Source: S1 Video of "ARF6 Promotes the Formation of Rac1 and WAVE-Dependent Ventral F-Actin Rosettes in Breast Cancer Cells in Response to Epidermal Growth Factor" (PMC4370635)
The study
The authors express ARF6 mutants or silence ARF6 in human MDA-MB-231 breast adenocarcinoma cells, and examine the actin cytoskeleton, its regulators and the cell edge, with and without epidermal growth factor.

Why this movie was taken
It is part of the basic live-imaging description of cells stably expressing ARF6T157N, a fast-cycling mutant used to mimic ARF6 hyperactivation. The cells also transiently express DsRed-cortactin, which reports cortactin, an F-actin-binding protein; it is shown in greyscale, brighter meaning more signal. Cells sit on unlabelled cross-linked gelatin and are imaged by TIRF microscopy, which shows only the part of the cell close to the substrate. Single panel; the white box marks a region of interest, probably the one enlarged in the matching figure. One image per minute, 19 frames, printed clock 0 to 18 min. Scale bar 10 µm. No control cell is shown in this movie.

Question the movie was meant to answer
How is cortactin distributed at the ventral surface of these cells, and does that distribution change over time, and if so how?

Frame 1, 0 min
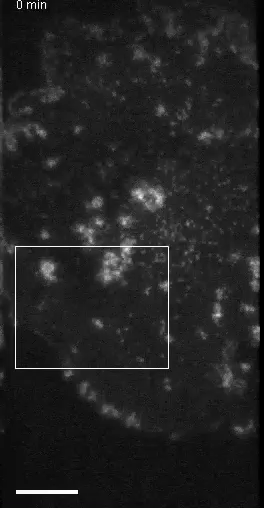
MDA-MB-231 cells press their ventral membrane against gelatin, where branched actin can drive edge protrusion, matrix-degrading invadopodia or podosome-like structures, and vesicle traffic. Cortactin takes part in all three: it binds F-actin and Arp2/3 and stabilises branches. ARF6 normally cycles between GDP and GTP, coupling endosomal recycling and membrane lipid signalling to actin assembly. The T157N mutant exchanges nucleotide faster, so these cells mimic excess ARF6 activity. The movie asks whether ventral cortactin sites are fixed or are continually built, moved and dismantled.

At the start, cortactin is already concentrated in discrete sites on a dim ventral background. Beneath the cell body it gathers in clusters several micrometres wide; one has a darker centre, hinting at a ring or rosette, while others look like aggregates of smaller spots. Between them lie many fine puncta, perhaps small actin patches or endocytic and endosomal structures. Cortactin also marks the periphery as a row of separate patches along the curved lower margin, suggesting that actin assembly there is local rather than continuous.

The clusters could be invadopodia or podosome-like assemblies, but cortactin alone cannot decide, and unlabelled gelatin gives no readout of degradation. Without a control cell, this pattern cannot yet be attributed to ARF6.

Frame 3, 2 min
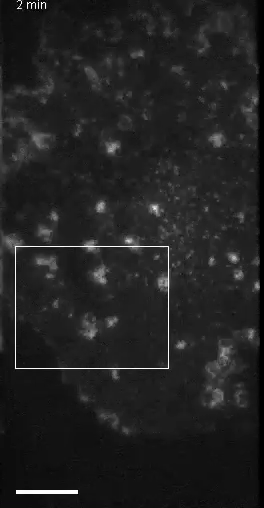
The cells remodel their large ventral cortactin assemblies within a minute or two, so these are not fixed structures. The ring-like cluster beneath the cell body opens into separate arcs by 1 min and leaves only a compact spot by 2 min. The broad aggregate at the top of the boxed region also shrinks. Meanwhile a new cluster forms lower in the box, near a small earlier spot, and toward the lower right margin a patch spreads into several loops with dim centres.

Loss in one place alongside gain in another argues against a simple focus change. Probably Arp2/3-branched actin is assembling locally, spreading outward and breaking down behind, with cortactin following the newer network. One-minute sampling cannot separate movement from dissolution and regrowth nearby. Such turnover fits ventral actin waves better than mature invadopodia, which in other work often last far longer. Podosome rosettes in Src-transformed fibroblasts also live for hours, about 200 min at the median (PMC5765046), so any rosettes here would be unusually short-lived. The lower margin keeps its cortactin patches, though fewer, without clearly advancing; at its far right corner it draws in by a few micrometres.

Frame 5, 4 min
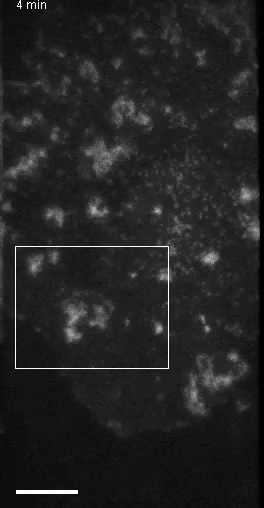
The ventral cortactin sites now show a repeated order: a compact site swells into a dense patch, then spreads and breaks into arcs. In the box, two neighbouring clusters give way to one solid crescent at 3 min, which by 4 min has opened into lobed arcs about 8 µm across with a faint outer rim. Beneath the cell body, a spot about 2.5 µm wide roughly doubles in width by 3 min and is a branched, irregular patch by 4 min. Other sites, including the upper cluster in the box, vanish within one minute, so not every site expands.

This sequence strengthens the case for outward-spreading actin assembly: probably Arp2/3 nucleation feeds itself at the rim while older network behind is dismantled. Sites are out of step, which suggests local triggering. The field of fine puncta persists, so it may be a separate cortactin pool. Cortactin patches at the lower margin fade without the edge advancing, giving no sign that cortactin there is driving protrusion.

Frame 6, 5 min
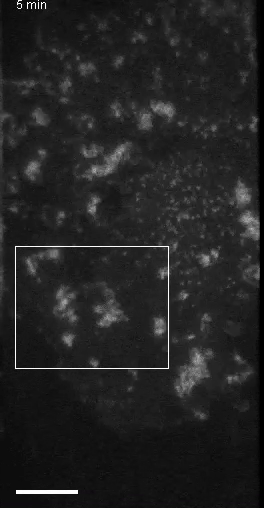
The boxed cortactin assembly breaks apart outward. The lobed arcs of 4 min are now separate left and right patches, each displaced roughly a micrometre or more away from a wider dim centre, with a smaller remnant below. This fits actin assembly continuing at the outer side while the interior network is dismantled, perhaps by cofilin-type severing, which this movie does not report. At the box's right edge, a compact site grows to about 2 by 3 µm, and a new spot appears near its lower border, so initiation continues while older sites fragment.

The looped assembly toward the lower right margin does the opposite: its open loops give way to one dense, oblique patch, with a separate arc beside it. The compact-to-arc order I described is therefore not universal; fresh assembly may refill recently cleared membrane, or arcs may merge. Beneath the cell body, the branched patch becomes an elongated band with a detached piece. Fine puncta persist. Cortactin at the lower margin is now barely visible, and the dim footprint there is starting to draw in, by about half a micrometre along most of its length.

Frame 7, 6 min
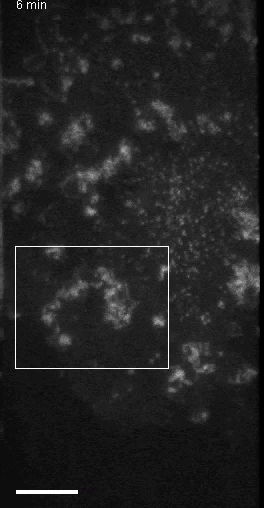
The large cortactin assembly in the boxed region keeps spreading outward and now forms an open arch. Its left and right patches, which I described as breaking apart, nearly join across the top. The structure widens from about 12 to 15 µm, with its outer edges moving 1-2 µm in one minute around a larger dim centre. This is what a travelling band of actin assembly would produce: probably Arp2/3 branching advances at the rim while network behind it is dismantled. Spread is uneven, since the remnant below barely moves and leaves the ring open there.

The dense patch toward the lower right margin splits into loops and separate pieces, so even the site that had refilled returns to the dense-to-arc sequence. On the cell's right side, a faint small ring gives way to a dense cluster about 5 µm across, and another patch swells beneath the cell body. In contrast, the compact site at the box's right edge shrinks without opening, so probably not every site reaches the spreading phase. The lower margin, now almost bare of cortactin, continues to draw in, by roughly 1 µm and more toward its right end. The box front therefore expands while the nearby ventral contact shrinks.

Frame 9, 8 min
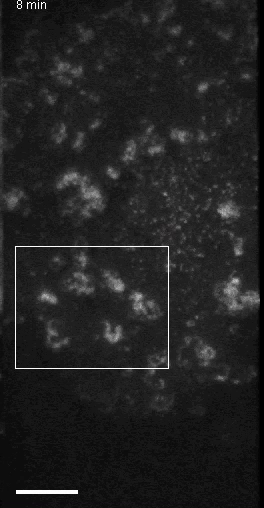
The cortactin assembly in the box continues outward but stops being a continuous band. Its arch splits into two arms at 7 min and, by 8 min, into about six patches around a dim interior. Its span grows from about 15 to 20 µm, almost all of it on the right side, which advances roughly 2 µm per minute while the left side barely moves. Directional spread with an interior that is not refilled fits a travelling actin front followed by membrane that is temporarily unable to reassemble, though local depletion of activators is equally possible.

Several fragments are themselves hook-shaped or looped, so pieces of a failing front may act as new assembly centres. Above the box, the elongated band condenses into a dense patch, then opens into an arch about 8 µm across, repeating the dense-to-arc order. The compact site at the box's right edge is gone by 7 min without opening. By contrast, the large right-hand cluster persists while changing shape, so site lifetimes differ.

The lower margin keeps withdrawing, by about 1 µm in these two minutes and several micrometres at its right end. At the opposite, upper left margin the footprint spreads into a gap that was bare at the start. The cell is thus probably shifting its contact area, retracting at one side while extending at the other.

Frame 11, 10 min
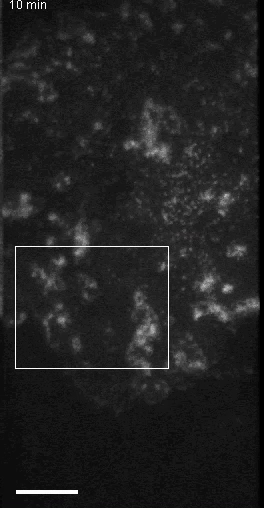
The cortactin front in the box stops advancing rightward and reorganises along its length. Its right arm first dims into a faint loop at 9 min, then by 10 min forms a chain of small loops and dense spots about 13 µm long, reaching the neighbouring assembly near the lower margin. Fresh actin assembly probably bridges the two; colliding dorsal-ruffle waves in fibroblasts often extinguish each other (PMC4289068), which is not evident here. The left patches lengthen, then break into weaker pieces. Most of the interior stays dim, consistent with slow recovery of assembly competence or loss of activators.

Above the box, the 8 µm arch splits at 9 min and is nearly gone by 10 min. Farther up, separate patches coalesce into a branched assembly about 10 µm long, again showing asynchronous turnover. The persistent right-hand cluster also fragments, then forms a curved band.

The cell withdraws further at its lower margin, by about 1 µm along the middle and up to 3 µm at the right. There the dim footprint below the curved band disappears between 9 and 10 min, leaving the band along a new concave edge. TIRF cannot tell retraction from membrane lifting. At the upper left, the gap is now largely covered by footprint with faint cortactin along its front, so cortactin marks an advancing edge as well as a receding one.

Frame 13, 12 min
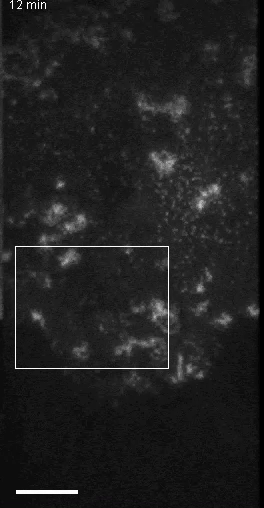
The upper cortactin assembly goes through the dense-to-ring-to-fragment sequence in two minutes. The branched patch opens by 11 min into a ring about 7 by 11 µm, then loses its sides, leaving an 8 µm band and a separate patch on opposite sides of a dim centre. Both remnants stay near their 11 min positions, so this minute is mainly breakdown, probably because severing and debranching outpace Arp2/3 assembly along the sides.

In the box, the chain also divides, into an upper patch with a faint loop crossing the right edge and a lower band about 8 µm long. The bridge therefore lasted only briefly. Above the box, patches form an irregular ring at 11 min, several micrometres below the place the arch had held, then separate again. The arch's own ground stays almost empty, so nothing here shows that cleared membrane has regained assembly competence. The right-hand band breaks into shrinking patches, while a dense patch consolidates within the persistent puncta. The lower margin recedes by about another micrometre, even where cortactin loops and patches lie close behind it.

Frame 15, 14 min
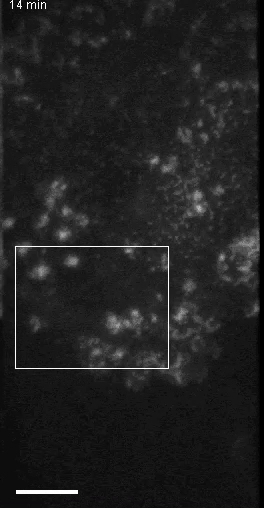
The ventral cortactin system is still starting new assemblies while old ones end. At the cell's right side, where only background lay at 12 min, a faint ring appears at 13 min and becomes a rosette at least 7 by 8 µm by 14 min, with patches inside it. No dense precursor is seen; it may have formed between frames or spread in from beyond the field, so the dense-to-ring order isn't established here. The internal patches suggest assembly can resume before the rim is lost.

In the box, the upper patch condenses at 13 min and vanishes by 14 min, while a separate patch to its left persists and gains a neighbour. The left patch lies on membrane that carried the front at 5-7 min and was dim from 9 to 12 min. Assembly competence there probably returns after about five minutes, though an assembly moving in from beside it would look similar. Its neighbour lies where part of the front lingered until 11 min, and most of the interior cleared by 8 min is still empty. Near the lower margin, wide loops break into a dimmer mesh as the margin draws in by 1-3 µm, faster than before. Above the box, broad patches resolve into compact spots, whereas the upper 8 µm band is largely gone within a minute. Fine puncta persist.

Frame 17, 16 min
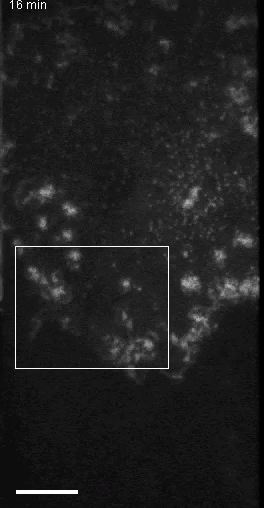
The cell continues to draw its ventral footprint in, now at its fastest. The dim margin at the lower right withdraws by about 3 µm and deepens the concave edge, and the lower left recedes as well. TIRF cannot tell true retraction from membrane lifting off the gelatin. By 16 min cortactin, previously in broad loops, lies along the lower right edge as a narrow mesh. Abundant cortactin thus does not ensure protrusion here; the loops may simply have been confined or partly lost as contact shrank.

The right-hand rosette develops a thick, dense rim around a dim centre at 15 min, then loses most of its upper side within a minute. A lower band at least 7 µm long remains near the edge, with separate patches above it. Probably actin disassembly outpaces Arp2/3 assembly over most of the ring. Meanwhile, just right of the box, a compact site grows into a dense patch about 3 µm wide, and inside the box a tiny spot at 15 min enlarges in previously dim membrane. Initiation therefore continues alongside breakdown.

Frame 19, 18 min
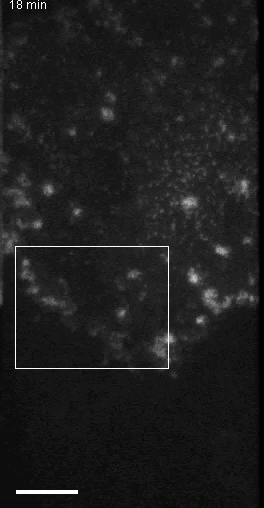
The ventral cortactin system keeps cycling to the end of the movie, with assembly and loss in different places. In the box, the spot that enlarged at 16 min spreads into a dim, open patch about 4 µm wide at 17 min and is mostly reduced to fragments by 18 min, a small, rapid version of the compact-to-open sequence. At the lower right edge, a dense patch opens into a hook, while the band beside the box almost disappears within a minute. The dense patch just right of the box flattens into an arc, then becomes compact again, so opening is not always a path to loss.

The withdrawal of the lower footprint now pauses, with little net change from 16 to 18 min. At the lower left, cortactin patches become a narrow band about 10 µm long along a concave edge, without protrusion. Cortactin turnover does not pause with the edge, so the two are not tightly coupled here. Farther up, two new spots appear at 17 min and the lower enlarges; fine puncta persist.

Overall, large sites turn over within minutes, consistent with actin waves or unusually short-lived podosome-like rosettes. Without a matched control, ARF6's contribution remains unresolved.

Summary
In these ARF6T157N-expressing MDA-MB-231 cells, ventral cortactin sites several micrometres wide are built, spread and lost within minutes, probably as Arp2/3-branched actin assembles at the outer side and is dismantled behind. At 0 min cortactin marks clusters, a ring, fine puncta and patches along the lower margin; the ring has opened by 2 min. The boxed assembly is the clearest cycle: a dense crescent at 3 min, lobed arcs at 4, an open arch at 6 and about six patches spanning 20 µm at 8, around a dim interior. Patches return at that interior's border by 13-14 min, while most of it stays empty. Other sites cycle out of step: one forms a ring at 11 min and breaks by 12, and a rosette on the right appears at 13 min and is mostly lost by 16. Some sites vanish without opening, and some become dense again. The field of fine puncta persists. From about 4 to 16 min (earlier at its right corner) the lower footprint withdraws steadily, by about 4 µm at the left, 6 µm in the middle and 9 µm or more at the right, then pauses. Its visible lower part shrinks by about a third, while the upper left margin spreads into a gap.

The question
Ventral cortactin occurs in large dense patches, arcs and rings, in fine puncta, and intermittently along the cell edge. The large sites change continually, often from dense to open to fragmented: their pattern beneath the cell body loses about half its resemblance in two minutes and nearly all in six. The puncta persist as a field. The movie answers the question clearly for distribution and change (0, 3-8, 11-12 and 13-16 min). It is only partial on mechanism: one frame per minute cannot always separate movement from loss and regrowth, and TIRF cannot separate disassembly from membrane lifting. Minute-scale turnover fits actin waves better than the long-lived podosome rosettes of Src-transformed fibroblasts (median about 200 min, PMC5765046), but without F-actin or matrix data the structures stay unidentified. Another ARF6T157N movie of the study shows similar arcs growing and breaking near the edge. Control-siRNA cells in a further movie carry mostly compact spots and an edge band, with fewer large patches. They are not a matched control, so whether ARF6T157N causes the pattern is not shown.

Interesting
1. Cleared membrane can refill after about five minutes. The boxed front spreads at up to about 2 µm per minute; one place it crossed at 5-7 min is dim at 9-12 and bright again at 13-14. Yet most of the interior, and the ground of the arch above the box, stay empty. This could mean an excitable actin system with a recovery period; low to moderate confidence, from one site. Faster imaging of F-actin, Arp2/3 and PI(4,5)P2, with acute Arp2/3 inhibition, would test it.

2. The field of fine puncta persists while large sites come and go, sometimes among it. Its detailed pattern barely resembles itself after five minutes, so individual puncta probably turn over or move too. They could be a separate pool on endocytic or recycling membranes, where ARF6 acts in other cells; low confidence in identity, and individual puncta were not tracked. Co-imaging clathrin, Rab11 and ARF6 would test it.

3. Cortactin lines a withdrawing edge at 10, 16 and 18 min, and only faintly marks the upper left edge as it advances. Retraction may gather or confine existing assemblies, or local branching may resist it; confident about footprint loss, low on cause. A membrane label with combined TIRF and confocal imaging would separate retraction from lifting, and myosin inhibition would test contractility.

